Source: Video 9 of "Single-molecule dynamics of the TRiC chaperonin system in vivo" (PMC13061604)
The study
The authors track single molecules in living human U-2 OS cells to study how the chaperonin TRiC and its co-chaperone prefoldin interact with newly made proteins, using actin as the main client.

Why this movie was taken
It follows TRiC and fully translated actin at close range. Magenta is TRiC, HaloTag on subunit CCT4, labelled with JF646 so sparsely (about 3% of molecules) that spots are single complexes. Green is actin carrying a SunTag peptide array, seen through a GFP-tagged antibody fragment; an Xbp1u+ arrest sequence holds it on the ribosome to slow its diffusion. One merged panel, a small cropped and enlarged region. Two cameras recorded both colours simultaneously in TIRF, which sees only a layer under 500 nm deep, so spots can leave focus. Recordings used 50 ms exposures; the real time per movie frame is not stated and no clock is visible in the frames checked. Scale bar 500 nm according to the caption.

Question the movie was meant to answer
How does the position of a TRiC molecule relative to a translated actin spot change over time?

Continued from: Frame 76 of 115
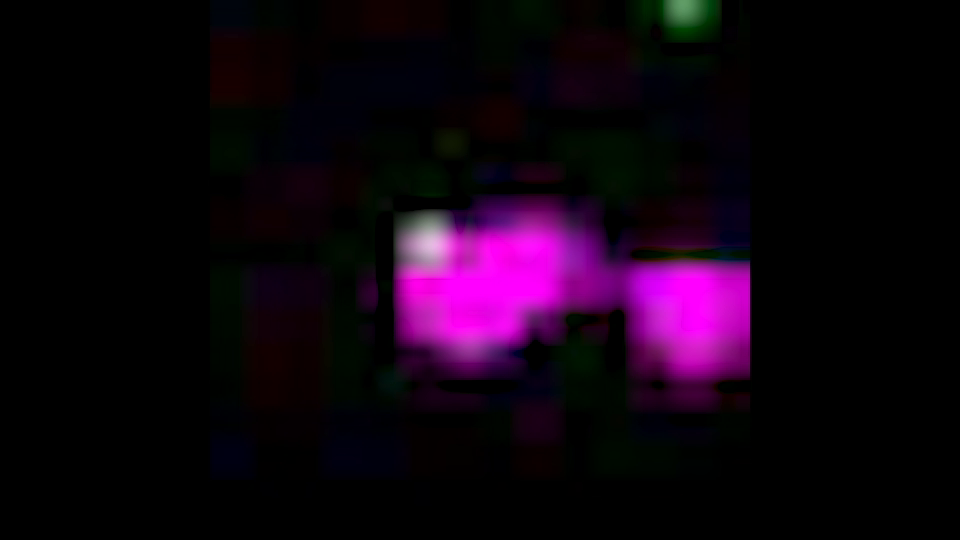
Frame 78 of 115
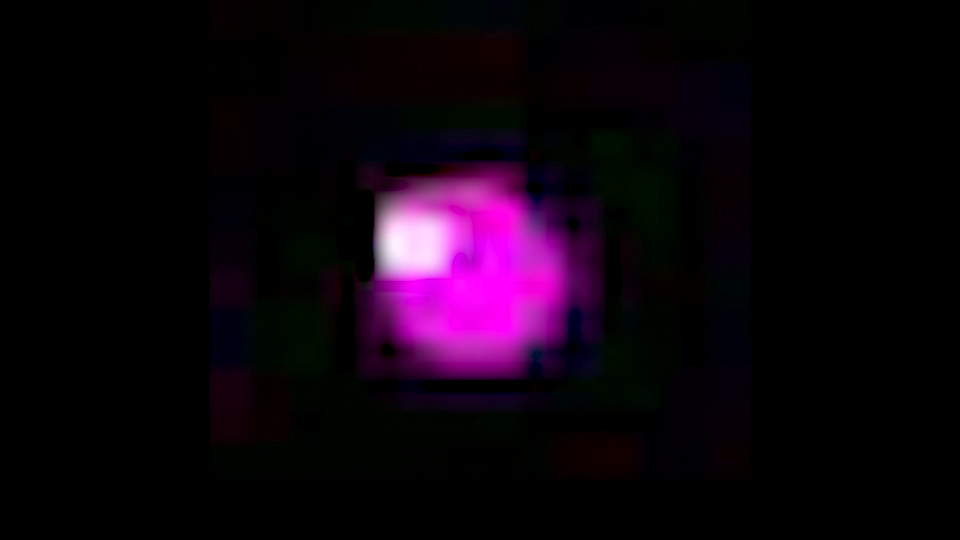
TRiC now overlaps the tethered actin more fully than in any frame since it moved to actin's flank around frame 36, except the brief merging in frame 53. Its signal extends across the whole actin spot and a little beyond it, where in frame 76 the two mixed only over a small, dim spot. The centres are still offset, with most of TRiC to one side, so this is closer proximity without the near-coincidence of frame 16. Actin has brightened with little sideways movement, probably by returning nearer the coverslip, and that accounts for part of the stronger mixed signal.

The labelled TRiC at the region's edge has gone just as the central signal becomes broad, rounded and larger than at any other time. Its total is about three times that of frame 75 and close to the central and edge signals of frame 76 added together, which fits the edge complex having come in beside the first. A single complex blurred by movement would spread its light rather than add so much, though a move toward the coverslip could contribute. The closer contact therefore cannot be assigned to the original TRiC. The distant actin has also disappeared, with no visible contact.

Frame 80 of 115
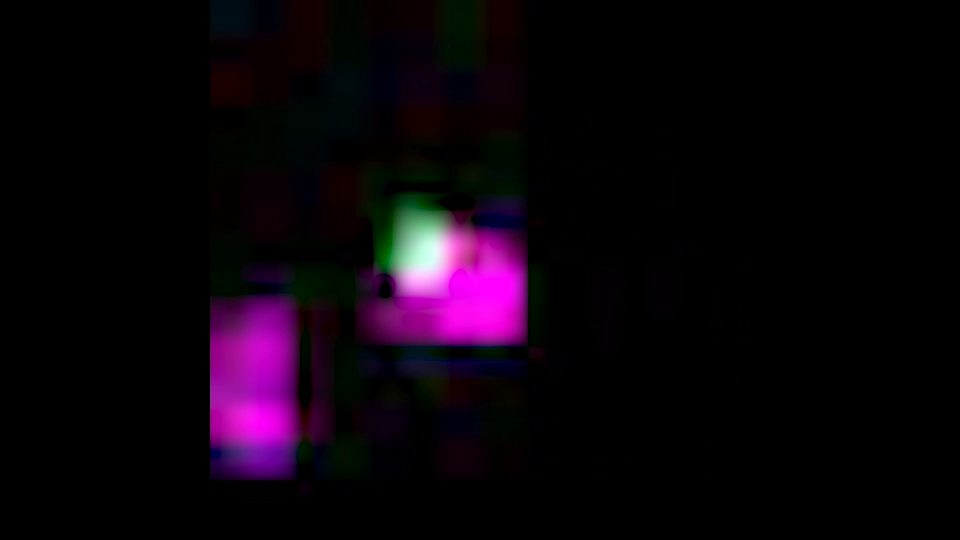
TRiC stays in contact with the tethered actin but no longer covers it: the full overlap of frame 78 is already lost in frame 79, leaving actin's far side free of TRiC signal, while the facing side is still shared in frame 80. Actin barely moves and the distance between the two centres even shrinks slightly, so the change is a narrowing of the central TRiC signal rather than a retreat. Its total falls to about half in frame 79. Departure of a second complex that had merged with it explains that better than one complex moving less during the exposure.

This gains support because a separate, dim TRiC appears on actin's opposite side in frame 79, just as the central signal shrinks. By frame 80 that position is empty and a brighter TRiC lies at the region's edge. If it is the same molecule, it moved about five times the present TRiC–actin separation in one step, as a freely diffusing complex might, while the central TRiC stayed near its client. Two unrelated newcomers are equally possible.

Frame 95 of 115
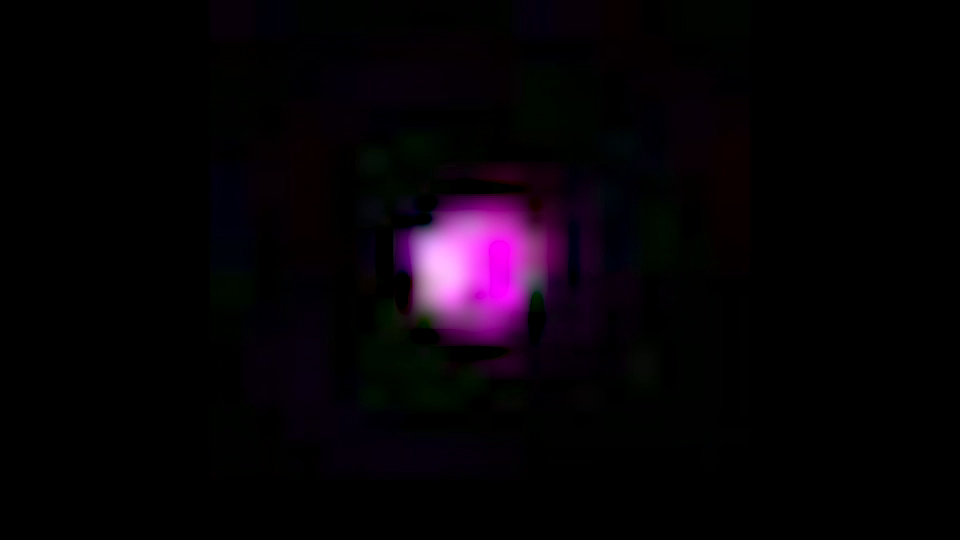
TRiC is now in its closest sustained contact with the tethered actin since the early encounters, but the actin is only intermittently visible. It fades from frame 81, cannot be detected in frames 85 to 87 while TRiC remains bright, and is clear again in frame 88 at the edge of TRiC. The two then sit partly apart in frame 90, sharing only a band between them. In frame 93 a faint actin lies almost at TRiC's centre, and it brightens in frames 94 and 95 with broad overlap, toward one side. Repeated return after partial separation again favours a flexible link, probably through the chain, prefoldin or the polysome, over rigid binding.

This time actin makes more of the visible movement, shifting toward TRiC between frames 90 and 93 while TRiC stays nearly in place. The client is therefore slow but not fixed, and TRiC may itself be confined locally. Actin's disappearance without TRiC means the two are not clearly coupled in depth. A different actin could also have returned.

The other TRiC lingers at the region's edge through frame 83 and is gone by frame 84, leaving one central signal. Overlap persists without it, but encapsulation remains unresolved.

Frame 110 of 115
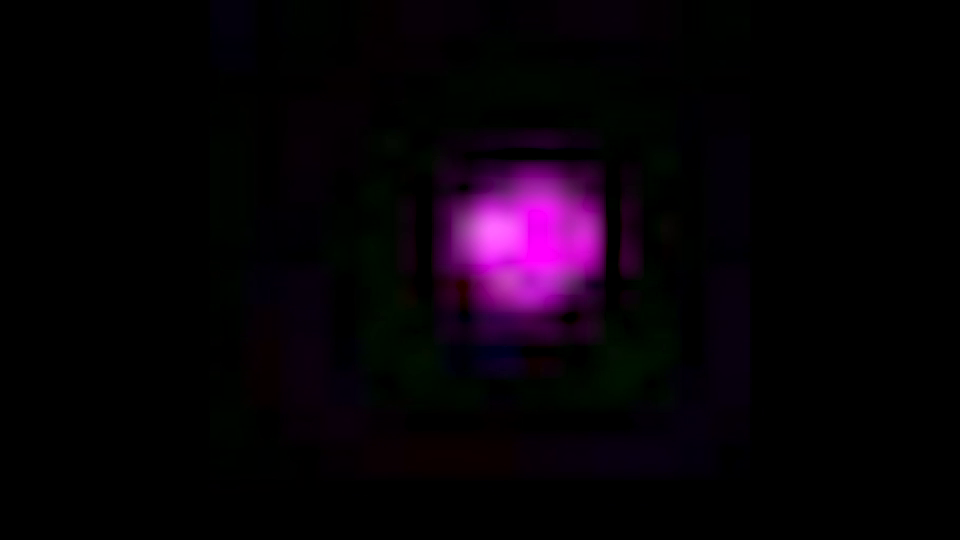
TRiC and the tethered actin stay in close contact and, for the first time, move a sustained distance together, although actin is seen only in some frames. From frame 95 to 110 both shift in the same overall direction by similar amounts, a bit under half the width of TRiC's spot. Whenever actin is clear (frames 95, 100, 101, 103 and 108) it lies on the same flank, with its signal largely inside TRiC's. Shared displacement at a fairly steady offset is the best support so far for a physical link, probably through the chain, prefoldin or the polysome. Sample drift could still mimic it, because no lasting second spot is in view for comparison.

Actin is undetectable in frames 98, 99, 105 to 107 and 109, strong in frame 101 and faint again in 110, while TRiC stays bright throughout. When visible it is also, on average, much dimmer than early in the movie, so some of its label has probably bleached or it sits deeper. Movement in depth probably adds the flicker, which leaves coupling loose in that direction. A different actin may also have returned, since the XBP1u pause is temporary (PMC6624018). Overlap near the optical limit cannot show whether the chain is inside the chamber.

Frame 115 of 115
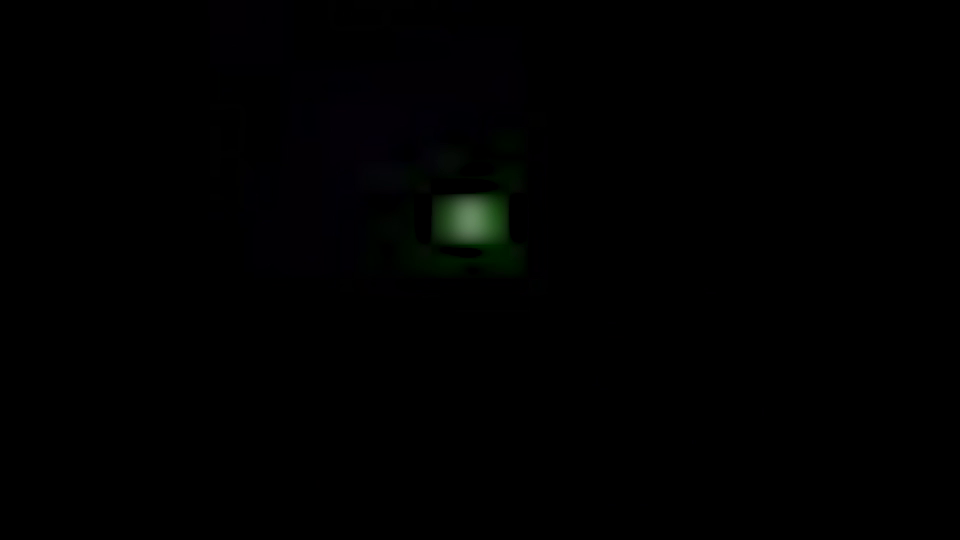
TRiC disappears in a single step at the end, leaving the tethered actin alone near the flank it had occupied. Until then the pairing persists: actin brightens in frame 111 and, in frame 113, still sits on the same side of TRiC with broad overlap. In frame 114 actin fades while TRiC stays bright and nearly in place. One frame later TRiC is gone and a dim actin is back, only slightly displaced.

Such abrupt loss, without prior dimming or outward movement, fits bleaching of a single JF646 dye, suggesting one labelled complex at the end. Release followed by rapid diffusion, or a move in depth, would look the same, so this does not time TRiC's dissociation from actin.

Overall, TRiC approached, swung away, returned and lingered. Repeated overlap with changing offsets favours flexible retention near the ribosome, but neither folding nor encapsulation is shown, and replacement of the original TRiC remains possible.

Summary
TRiC is an ATP-driven chaperonin that folds actin in its chamber. Here, finished actin was held on its ribosome by an arrest sequence, making it a slow target that a sparsely labelled TRiC could visit. Real time is unknown, so I give movie frames; every fifth one is a repeat, leaving 92 distinct images.

TRiC began apart from actin (frame 1), approached by frames 3–5, overlapped it from frames 6–13, swung out at 14–15 and returned in a single step at 16. It stayed in mobile contact through about frame 33, parting briefly at 34. From 36 to about 75 it stood mostly edge to edge or slightly apart, merging with actin once, in frame 53. Through frame 70 this hovering TRiC carried only about a quarter of the earlier signal. A second complex probably joined at 76–78 and left by 79. Close contact then held from 83 to 113 whenever actin was visible, with similar net displacement of both molecules from 95 to 110. TRiC vanished at 115 while a dim actin remained, which fits bleaching but also release or movement in depth.

Repeated return probably reflects a flexible link through the chain, prefoldin or the polysome. A review of this line of work describes actin cycling on and off TRiC while TRiC often remains near polysomes (PMC13571230). Folding and encapsulation were not visible.

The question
The movie answers this partly. TRiC's position relative to actin fluctuates between clear separation (1, 14, 36, 58), partial overlap (8, 26, 80) and near-coincidence (16, 53, 93), without lasting escape until its signal disappears at 115. It also changes flank (31, 73), so it is not held at one rigid position. Frames 95–110 give the best evidence for a link, since both move similarly at a fairly steady offset, although drift could mimic this and actin is missing from several of those frames. Earlier, their step-by-step movements show no clear correlation.

The movie does not establish binding, a dwell time or one continuous TRiC identity: overlap is diffraction-limited, TRiC's signal drops sharply at 35–36 and rises again from 71, and another complex probably merged with the central signal around 76–78.

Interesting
First, TRiC lingers beside actin with separated centres (mostly 36–75) and is much dimmer there through frame 70. The gap, comparable to a spot's width, greatly exceeds TRiC's roughly 16 nm diameter, so TRiC may be held elsewhere on the polysome or by an extended chain, or a deeper, different complex may be lying close by. I am moderately confident of the lingering but unsure of its cause. A fixed camera misregistration is unlikely to explain it, since the two coincide in frames 16 and 53. Prefoldin depletion, puromycin release and two-colour labelling of TRiC would test this.

Second, actin repeatedly vanishes while TRiC stays visible (44, 69–70, 85–87, 98–99, 105–107, 109, 114), and its typical signal falls several-fold over the movie. The companion movie of prefoldin with the same actin reporter shows similar flicker and fading, while actin mRNA in another companion movie stays mostly steady. The flicker is therefore probably a property of the actin reporter or of its movement in depth rather than an effect of TRiC; replacement by another actin is also possible. Three-dimensional tracking with a second label on the mRNA would distinguish these.

Third, other labelled TRiCs pass nearby (8, 56–60, 66–69, 75–76, 79–83). With about 3% labelled, this could mean dense TRiC supply or local recruitment to polysomes; my confidence in recruitment is low. Comparing visits with randomised positions and a non-client SunTag reporter would test it.

